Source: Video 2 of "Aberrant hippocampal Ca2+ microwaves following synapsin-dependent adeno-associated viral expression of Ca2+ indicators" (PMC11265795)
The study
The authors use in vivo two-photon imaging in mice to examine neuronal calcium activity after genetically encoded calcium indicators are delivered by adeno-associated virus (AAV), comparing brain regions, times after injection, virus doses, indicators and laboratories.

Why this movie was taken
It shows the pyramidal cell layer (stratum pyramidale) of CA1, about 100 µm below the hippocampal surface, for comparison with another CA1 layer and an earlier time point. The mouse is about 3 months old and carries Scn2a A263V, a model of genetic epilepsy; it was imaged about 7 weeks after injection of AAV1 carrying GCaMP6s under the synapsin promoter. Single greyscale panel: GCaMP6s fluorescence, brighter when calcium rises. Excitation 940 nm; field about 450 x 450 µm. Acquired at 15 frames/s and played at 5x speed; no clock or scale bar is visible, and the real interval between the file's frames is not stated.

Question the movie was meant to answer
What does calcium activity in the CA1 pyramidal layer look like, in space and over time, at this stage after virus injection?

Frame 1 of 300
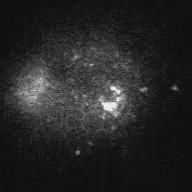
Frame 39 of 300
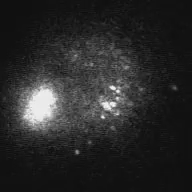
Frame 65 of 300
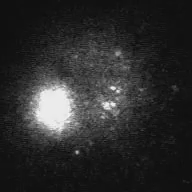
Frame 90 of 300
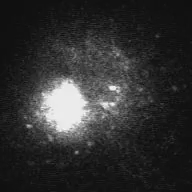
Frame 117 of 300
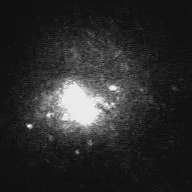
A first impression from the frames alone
The wave may trace most of a loop, heading back toward where it entered. Seen: the faint entry patch first moves about 35 µm along one side of the field, then crosses it, turns, and at the end moves as a weak glow back toward the entry side. All these turns have the same sense. Including the entry movement makes the path a larger part of a loop than the notes describe. At the observed pace, roughly another 100 frames could bring the exit glow near the entry site. Inference: re-entry around a poorly recruited core is possible, with the next lap missed because the movie ends. The return is not shown, and the brightness pattern at frame 1 does not simply match one complete lap, because the cells of the later arc are then mostly dim.

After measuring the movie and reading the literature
A hippocampal calcium wave follows most of a loop
In one mouse hippocampus recording, a slow virus-induced calcium wave travels about three-quarters of the way round a loop towards where it entered, but the loop does not close before the movie ends and no second lap is seen in any of the paper's six movies.

Two things come first. The loop never closes in this movie, and the one test for an earlier lap came out against it. The test that would decide, a longer raw recording at several depths, cannot be run here.

Virus-delivered calcium indicators can set off slow patches of activity that creep through hippocampus. The first reader noticed that this patch bends nearly into a loop and wondered about re-entry.

The path is real. In the one wave seen, the front enters at the left, drifts about 34 um down that side, crosses, turns up the right and heads back left along the top. Time of peak turns one way round a dim pocket, covering about 280 degrees. Nothing is spliced and isolated spots stay put. A fading trail at frame 1 shows the wave had come from the upper left, towards which the exit glow points at the end. About 80 um between them is still unlit.

Re-entry is not shown. After a 360-frame lap, 22-50% of peak should remain at the top of the loop at frame 1; after 400 frames, 8-23%. No more than about 2% is seen. Longer or weaker laps escape this test. The exit glow is also dimmer, through fading or loss of focus, and another cell group bright at frame 1 does not fit an earlier lap.

Of five sister movies, three show curling paths, and only Video 3 does so as one continuous wave. There the wave comes back beside its start, but the starting sites rise only to the level they had at frame 1, which may be plain recovery. Videos 5 and 6 re-light tissue at full strength, but one front leaves view and the other follows a merger of two waves. Videos 1 and 4 look mostly open or local. A sustained second lap is seen in none of the six movies. Turning direction differs between movies.

So what is seen is a curved, unclosed path. Its cause is untested: used or poorly excitable tissue could steer it, and so could a curved cell layer crossing a flat image plane. Loops are not obligatory.

The paper gives size, speed and rate, not path shape. Circling and spiral spreading depolarizations are already described in cortex. What remains new is small: indicator-induced hippocampal waves can follow loop-like paths.

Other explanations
1. True sustained re-entry, next lap cut off (15%). For: entry lies where the exit points; single turn of peak time. Against: no residue of an equal lap up to about 400 frames; fading exit; no second lap in 0 of 6 movies; Video 3's starting sites regain only their fr 1 level.
2. Curvature imposed by anatomy or imaging plane, with entry, exit and pocket out of focus (20% as the main cause; can coexist with the best account). For: entry and exit are blurred; the pocket does brighten somewhat (63 to 89), so it is not clearly unrecruited. Against: Video 3, in another layer, also curls. One plane per movie cannot settle it.
3. Two unrelated waves. For: the cell group at (110,104) is fading at fr 1 while the upper arc is dim, so some earlier activity did not follow this loop; Videos 1 and 6 hold concurrent waves. Against for the main path: the front is continuous from fr 1 to fr 300.
4. Drift, splicing or saturation: rejected.
5. Concentric spreading depolarization: not supported; the patch moves as a confined body and the paper argues against it.

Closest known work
Nearest opened: PMC11265795 (same movies; reports waves, speed and size, not their turning). PMC7393358 (passages opened): cites radial, circling spiral and reverberating spreading depolarizations in gyrencephalic brain (Santos 2014, not opened) and depolarizations circling an ischaemic core in rodents; saw direction changes but no re-entry in its own mice. Same: slow abnormal brain waves that change direction or circle. Differs: cortical spreading depolarization, not indicator-induced CA1 microwaves. Left as new: only that such microwaves can follow curled, loop-like paths. PMC5784157 (abstract opening only): slow moving source in in-vitro epileptic hippocampus; no rotation mentioned there. PMC9524168 (abstract opening only): spirals ending by chance in cardiac models. Eight further topic searches gave no report of rotating hippocampal microwaves; the search covers titles and abstracts of open papers only.

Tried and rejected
Period from a phase fit: flat above about 440 frames. Cell-by-cell comparison as proof of a prior lap: the group at (110,104) is bright at fr 1, but cells peaking after fr 250 are not (early contrast 11, late 64). Common handedness: Videos 3, 5 and 6 turn clockwise, Video 2 anticlockwise in image coordinates; camera orientation unknown. Video 3 re-excitation: withdrawn, its starting sites only regain their fr 1 level. Video 6 as a clean loop: two waves merge and the start (105,52) goes only from 81 to 104. Video 4 trace failed (missing file), so it was judged by eye; no null model for rotation was run.

